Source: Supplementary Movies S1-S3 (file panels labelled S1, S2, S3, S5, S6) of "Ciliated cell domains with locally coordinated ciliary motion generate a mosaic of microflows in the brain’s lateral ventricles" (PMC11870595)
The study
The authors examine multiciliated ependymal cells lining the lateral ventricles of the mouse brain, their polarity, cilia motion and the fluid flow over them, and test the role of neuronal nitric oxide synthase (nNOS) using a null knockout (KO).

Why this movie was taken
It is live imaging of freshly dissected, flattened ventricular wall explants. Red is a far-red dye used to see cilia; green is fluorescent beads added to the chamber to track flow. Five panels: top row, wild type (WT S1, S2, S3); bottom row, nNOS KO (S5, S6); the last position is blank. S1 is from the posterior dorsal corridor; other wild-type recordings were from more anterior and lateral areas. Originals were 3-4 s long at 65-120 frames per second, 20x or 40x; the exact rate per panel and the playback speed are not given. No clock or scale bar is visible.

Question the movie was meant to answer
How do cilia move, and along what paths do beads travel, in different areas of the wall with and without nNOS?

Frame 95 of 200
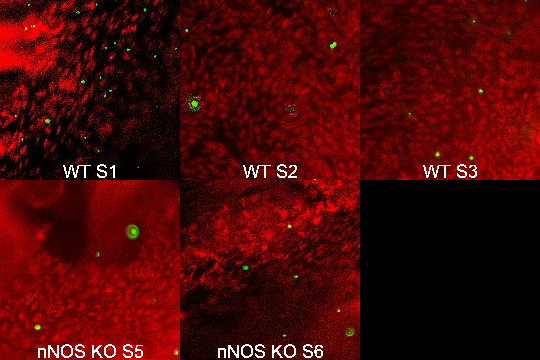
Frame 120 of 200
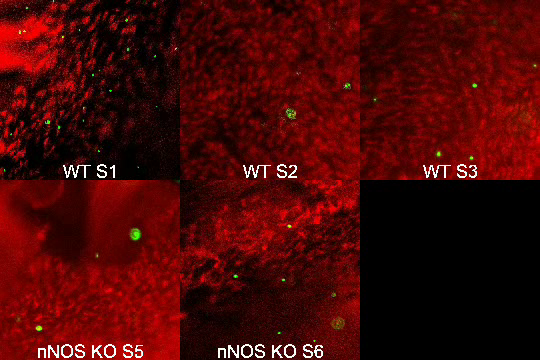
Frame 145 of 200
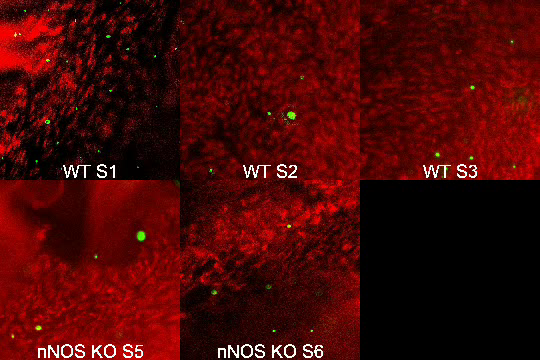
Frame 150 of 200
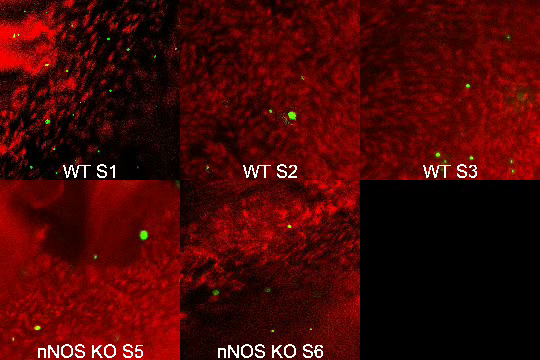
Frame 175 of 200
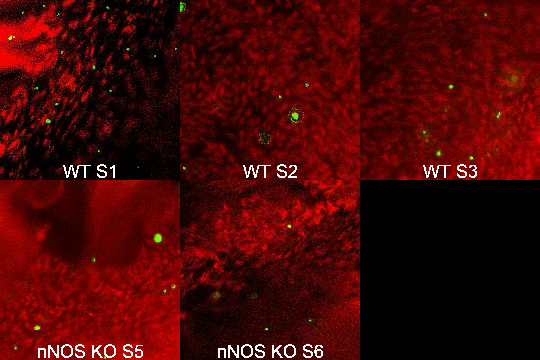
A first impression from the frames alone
Beads seem to cross the focal plane in the same sense where wild-type streams meet, suggesting vertical flow at a stagnation zone. Seen: one large bead appears near the middle around frame 91 as a faint grainy disc. It hardly moves sideways, sharpens to a bright core by about 143-150, then gains a ring while starting outward. The earlier large bead shows the same order: grainy at frame 1, solid by about 26-40, then core plus ring as it leaves on the opposite side. A third faint disc appears around 160 near the same zone and brightens by 200. Established: bead images above and below focus often differ, so a repeated order suggests passage through focus in one sense. Inference: fluid may sink toward (or rise from) the wall where opposing tuft fields meet and leave along it. Ependyma would then exchange near-wall and bulk CSF locally as well as move it along the wall. The notes mention height change but not this shared order. Settling of large beads is the main rival explanation.

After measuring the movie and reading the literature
Large beads change depth where ependymal streams meet
Over one patch of mouse brain-ventricle wall where local streams meet, two of three large fluorescent particles passed through focus in the same order and the third showed only the first half, so they probably changed height; the movie cannot show whether the fluid itself sank or rose there.

Whether fluid sinks or rises at this meeting zone cannot be decided here: the bead image is not calibrated for depth and there is no arrested-cilia control. The one test available, whether the effect is confined to the meeting zone, came out against the claim.

Cilia on the ventricle wall push cerebrospinal fluid along it. Where groups of cells push in different directions, fluid may also move toward or away from the wall. The first reader thought S2 showed this.

The observation holds for 2 of 3 large beads. Bead A starts as a speckled disc, becomes a solid core and gains a ring. Bead B, almost stationary near the meeting point, repeats this about 110-120 frames later (rank correlation 0.96). Bead C shows only the first half, and its match to A is not significant. The cilia image barely shifts and its sharpness changes smoothly, so focus drift is unlikely. The simplest reading is a change in height.

The interpretation goes further than the evidence. In the same field a bead pair goes from sharp to dim and speckled, and A itself partly reverses. In other wild-type panels two large beads go from focus to ring while streaming. In knockout S5 a large bead goes from ring to focus, and ring images shrink in S3 and one S4 panel. Two further beads look alike on both sides of focus, so direction cannot be read safely across panels. The in-plane flow is a saddle, and its divergence near the centre changes sign when single beads are left out. The whole-field value is weakly positive.

Settling is the main rival, at about 30%. The stated 1-2 um beads are too small to settle visibly by Stokes estimate, but these three objects look larger and may be clumps that fall several micrometres. Opposite orders elsewhere argue against settling alone. I favour transport in three-dimensional ciliary flow, at about 55%.

Figure 4D-E plots these streams, and the text describes circles of radially beating cells in S2. By eye, A and C lie at two of those circles, a post hoc match. I found no treatment of bead height in the parts read. The nearest opened work is a simulation of vertical mixing by ciliary clusters. Searches found no measurement at ependymal meeting zones.

A z-stack of stuck beads on the same objective, and the same beads over arrested cilia, would decide it.

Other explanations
1. Settling of large clumps (about 30%). For: A, B and C have cores about 7 px wide, very roughly 10 um by the Fig. 4 bar read by eye and inflated by saturation; a 10 um particle could sink about 3 um/s (calculation), several um over the movie; A, B and two S4 beads share one order. Against: S5 and others run the opposite way if the optics are the same; A partly reverses.
2. Ordinary streaming past a tilted or folded wall (about 10%). For: large beads leave focus in S4 panels while streaming. Against: B sharpens while almost stationary.
3. Focus or stage drift (<5%). Against: stable cilia image; beads cross focus at different times; opposite trend in the same field.
4. Bead rotation or display thresholding (<5% for the whole sequence). The speckle is probably low signal plus display scaling, but that does not give the ring.

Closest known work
Nearest opened: PMC12779159 (passages read), 3D simulation in which ciliary clusters give upward transport, vertical mixing and swirls. Same: wall-normal transport by ciliary groups. Differs: a model of airway, not measured ependyma.
- PMC11870595 (source, opened): same recording, in-plane microflows and radial cell circles; no vertical motion in what I read.
- PMC7017332 (passage read): third-ventricle bead tracking, straight and bent flows and whirls; no wall-normal component in the passage returned.
- PMC12344991 (passages read): zebrafish ventricle model with cilia-made vortex compartments.
- PMC7200650 (abstract only): coral cilia vortices enhance mixing near the tissue surface.
- PMC7616087 (abstract only): fluid mechanics of mosaic ciliated tissue.
Left as new: only a hint, in three uncalibrated beads, of height change at an ependymal meeting zone. Seven searches found no measurement of it; absence there is not proof.

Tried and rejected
- Stage or focus drift: rejected by registration and cilia sharpness.
- Duplicate frames: none in this panel.
- Horizontal divergence as a predictor of vertical direction: sign near the centre depends on which bead is dropped.
- Using other panels to calibrate the ring side: one KO bead shows rings before and after focus and one S4 bead shows similar hollow images before and after, so the ring is not a safe sign marker across panels. This also weakens the use of S5 as an opposite-direction case.
- media-4 as a replicate: its S2 panel is the same recording.
- media-6 and media-7: four frames each viewed, no comparable test.

